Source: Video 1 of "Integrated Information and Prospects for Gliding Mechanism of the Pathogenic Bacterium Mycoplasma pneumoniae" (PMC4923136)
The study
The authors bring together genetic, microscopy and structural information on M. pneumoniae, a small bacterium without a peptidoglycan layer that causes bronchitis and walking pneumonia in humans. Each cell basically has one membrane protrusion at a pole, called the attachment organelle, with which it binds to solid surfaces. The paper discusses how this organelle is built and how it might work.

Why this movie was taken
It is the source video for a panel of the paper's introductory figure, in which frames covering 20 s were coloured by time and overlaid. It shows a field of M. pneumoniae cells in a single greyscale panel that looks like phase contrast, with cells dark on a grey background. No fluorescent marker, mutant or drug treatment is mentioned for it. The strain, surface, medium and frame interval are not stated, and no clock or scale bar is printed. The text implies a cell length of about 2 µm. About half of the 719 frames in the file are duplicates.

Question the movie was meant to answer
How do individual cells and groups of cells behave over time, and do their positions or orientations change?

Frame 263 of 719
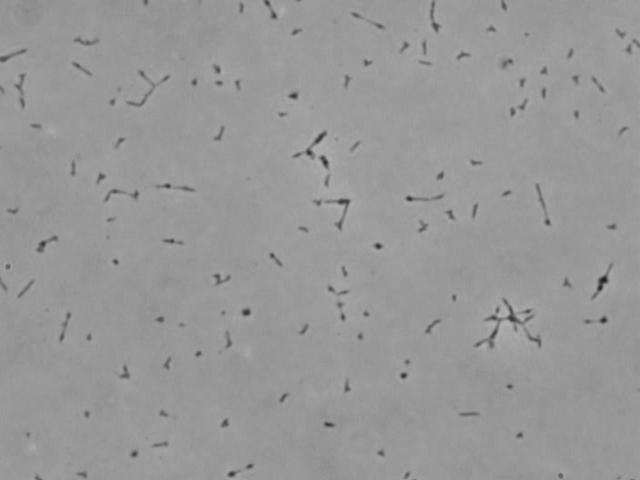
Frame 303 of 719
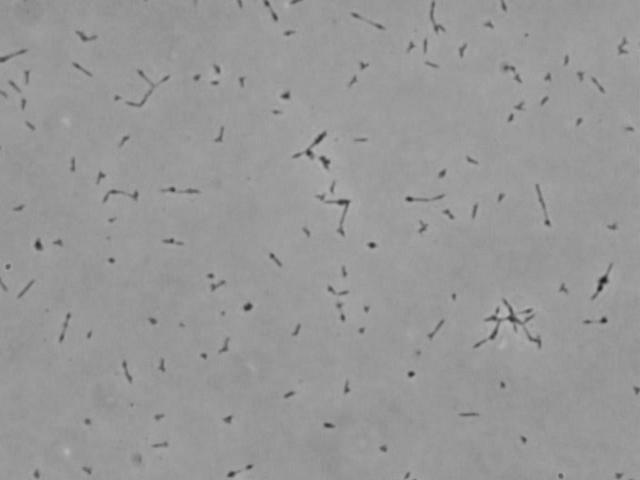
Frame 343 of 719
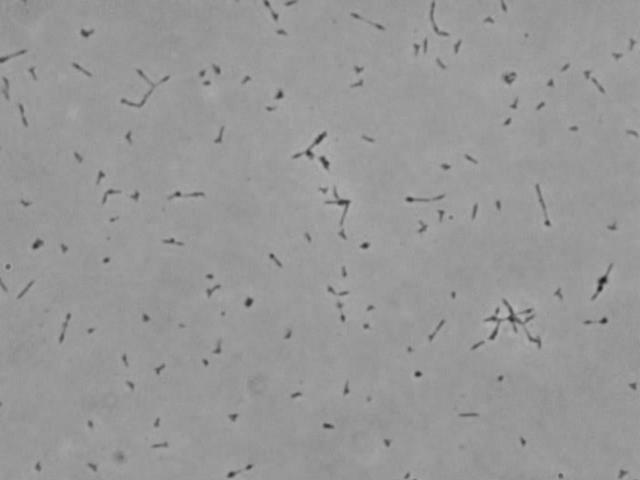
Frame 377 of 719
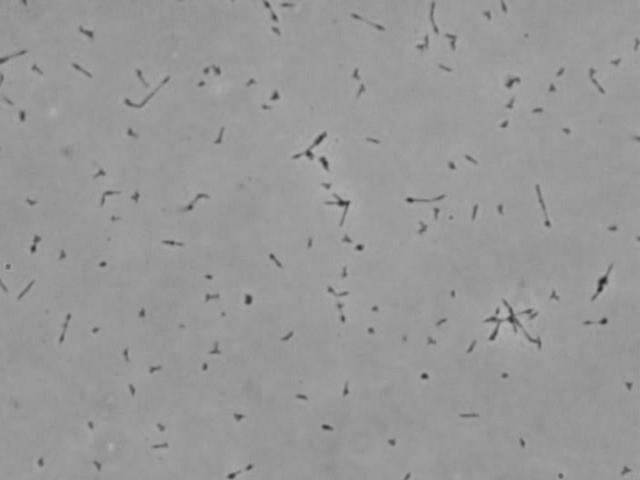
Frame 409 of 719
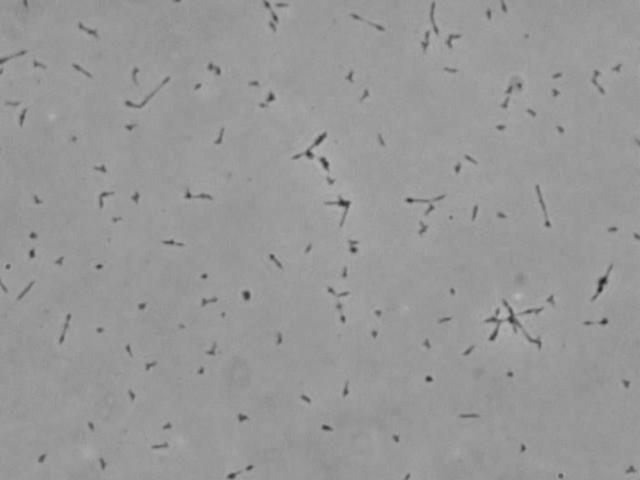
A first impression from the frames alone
One chain is broken three times in series, each time after stretching or while held at both ends. Frames show the chain opening and lengthening, parting at its middle (226-247), then the hooked remainder failing at its thin span (329-343), then the freed piece lengthening and parting (534-554). Pieces stay sharp near their old places after each break. Inference: independently pulling organelles load the junctions until the weakest fails, so cell-cell links have a strength comparable to the gliding force. Not established: whether the links were division bridges or adhesive contacts. The serial order could report relative junction strength.

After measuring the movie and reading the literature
One bacterial chain lengthens and breaks three times
In one short chain of wall-less gliding bacteria, three links lengthened and then parted suddenly (3 of 3), most likely because the cells pulled on them, but this is a single chain with no non-gliding control, and gliding is already known to help separate such cells.

Two tests that would settle the cause cannot be run: there is no non-gliding control and no label showing what the links are. A third, whether lengthening generally precedes separation in this field, was run and is only weakly favourable. What follows is about one chain.

Mycoplasma pneumoniae has no wall and glides on its attachment organelle. The first reader saw a chain come apart three times. The pixels bear this out: after drift removal, the thin link vanishes suddenly at frames 225-229, 331-335 and 545-551, with all pieces still sharp and in place.

All three link regions had lengthened, by about 21%, 75% and 55%, and the whole chain went from 51 to 83 px before the first break. Much of this was slow and early: a separate length test gives only 3% in the last 20 frames at break 1 and 5% in the last 60 at break 2. The best sign of tension is at break 1. The cell body beside the link moved at no more than 1.9 px per 30 file frames in 15 of 15 earlier windows and at 3.2-7.8 in 8 of 8 later ones; free cells glide at 4.8. It was held, then let go. Shortening was prompt after breaks 2 and 3, but slow and mixed with rearrangement after break 1.

The claim about relative strength fails. The fork-shaped middle cell moved 0.4 px at break 1, so the first two links lie on either side of an anchor and need not share a load; the third was loaded later. Nor is the pattern general: of four other drawn-out separations, two lengthened first and two did not, and one dumbbell neither lengthened nor broke. Across candidates joined for 60 frames, 15 of 30 lengthened by 10% or more, against 28% of 60 that did not separate, and many are mere contacts gliding apart. Two of the three links part beside the fork, so a peeled contact or stuck tail fits them as well as a division bridge.

The source paper uses the video for gliding tracks. Its Figure 1 shows this field, with the chain's right part as one unbroken track and no remark on breakage. That motility is the primary force aiding cytokinesis in this species is in print, as is gliding as the force that parts old and new organelles. The primary time-lapse paper was unreadable here. This is a clean but single case of a known kind.

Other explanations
1) End of cell division completed by gliding: fits thin bridges and the literature; no label or lineage. A form of the same tension account; about 50% that at least one of the 3 links is such a bridge.
2) A contact or a tail stuck to the fork or glass that peels: breaks 1 and 2 (2 of 3) part beside the fork, and contacts form and come apart elsewhere. About 40% for breaks 1 or 2; also under tension.
3) Scission by the cells' own division machinery, with gliding only moving the pieces apart: about 15%. The slow last-stage lengthening at breaks 1 and 2 leaves room for it; the body's release at break 1 speaks against it there.
4) Focus loss or compression: pieces stay sharp and neighbours unchanged; under 3%.
5) Flow or drift: ends move oppositely while the fork stays; under 3%.

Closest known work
Nearest opened: PMC8475190 (by keyword). It says motility seems to be the primary force facilitating cytokinesis in M. pneumoniae, citing Hasselbring 2006. Same: gliding helps separate linked cells. Left as new: only the measured sequence in one chain, three links lengthening and parting, with release of a held cell body at one of them.
PMC2759538 (opened by keyword): the old organelle resumes gliding and supplies the strength to move the new one to the opposite pole; less gliding, more cells with two organelles. Same force, different event.
PMC8498583 (opened by keyword): stall force 23.7 pN (M129) and 19.7 pN (FH); gives the scale of the pull, nothing found on links.
PMC8191905 (opened by keyword): names the organelle's role in division; no chain breakage found.
PMC4937208 (not opened, search result only): M. mobile detachment force from glass.
Not readable: Hasselbring 2006 (PMC1637632) and Bredt 1968 (seen only as a reference), the primary time-lapse studies; either may already show this.

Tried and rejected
Neck darkness as junction strength: values just before failure differ (about 7, 9, 13) and the links are near or below resolution.
Lead-tip speed from a fixed kymograph window: spoiled by debris at 227-257.
Field-wide break rate: the 65-event list was viewed and is mostly cells touching and parting, with some threshold flicker, so no rate is given.
Automated lengthening test against a null: only suggestive (15 of 30 against 28% of 60) and contaminated by gaps and contacts.
Length noise on still rods: the boxes or threshold mostly failed; on the dumbbell, of which usually only one half was measured, IQR 18.8-20.8 px.
Earlier wording that the stretch is 'largely recovered' is withdrawn: the shortening at break 1 is slow and confounded by rearrangement.

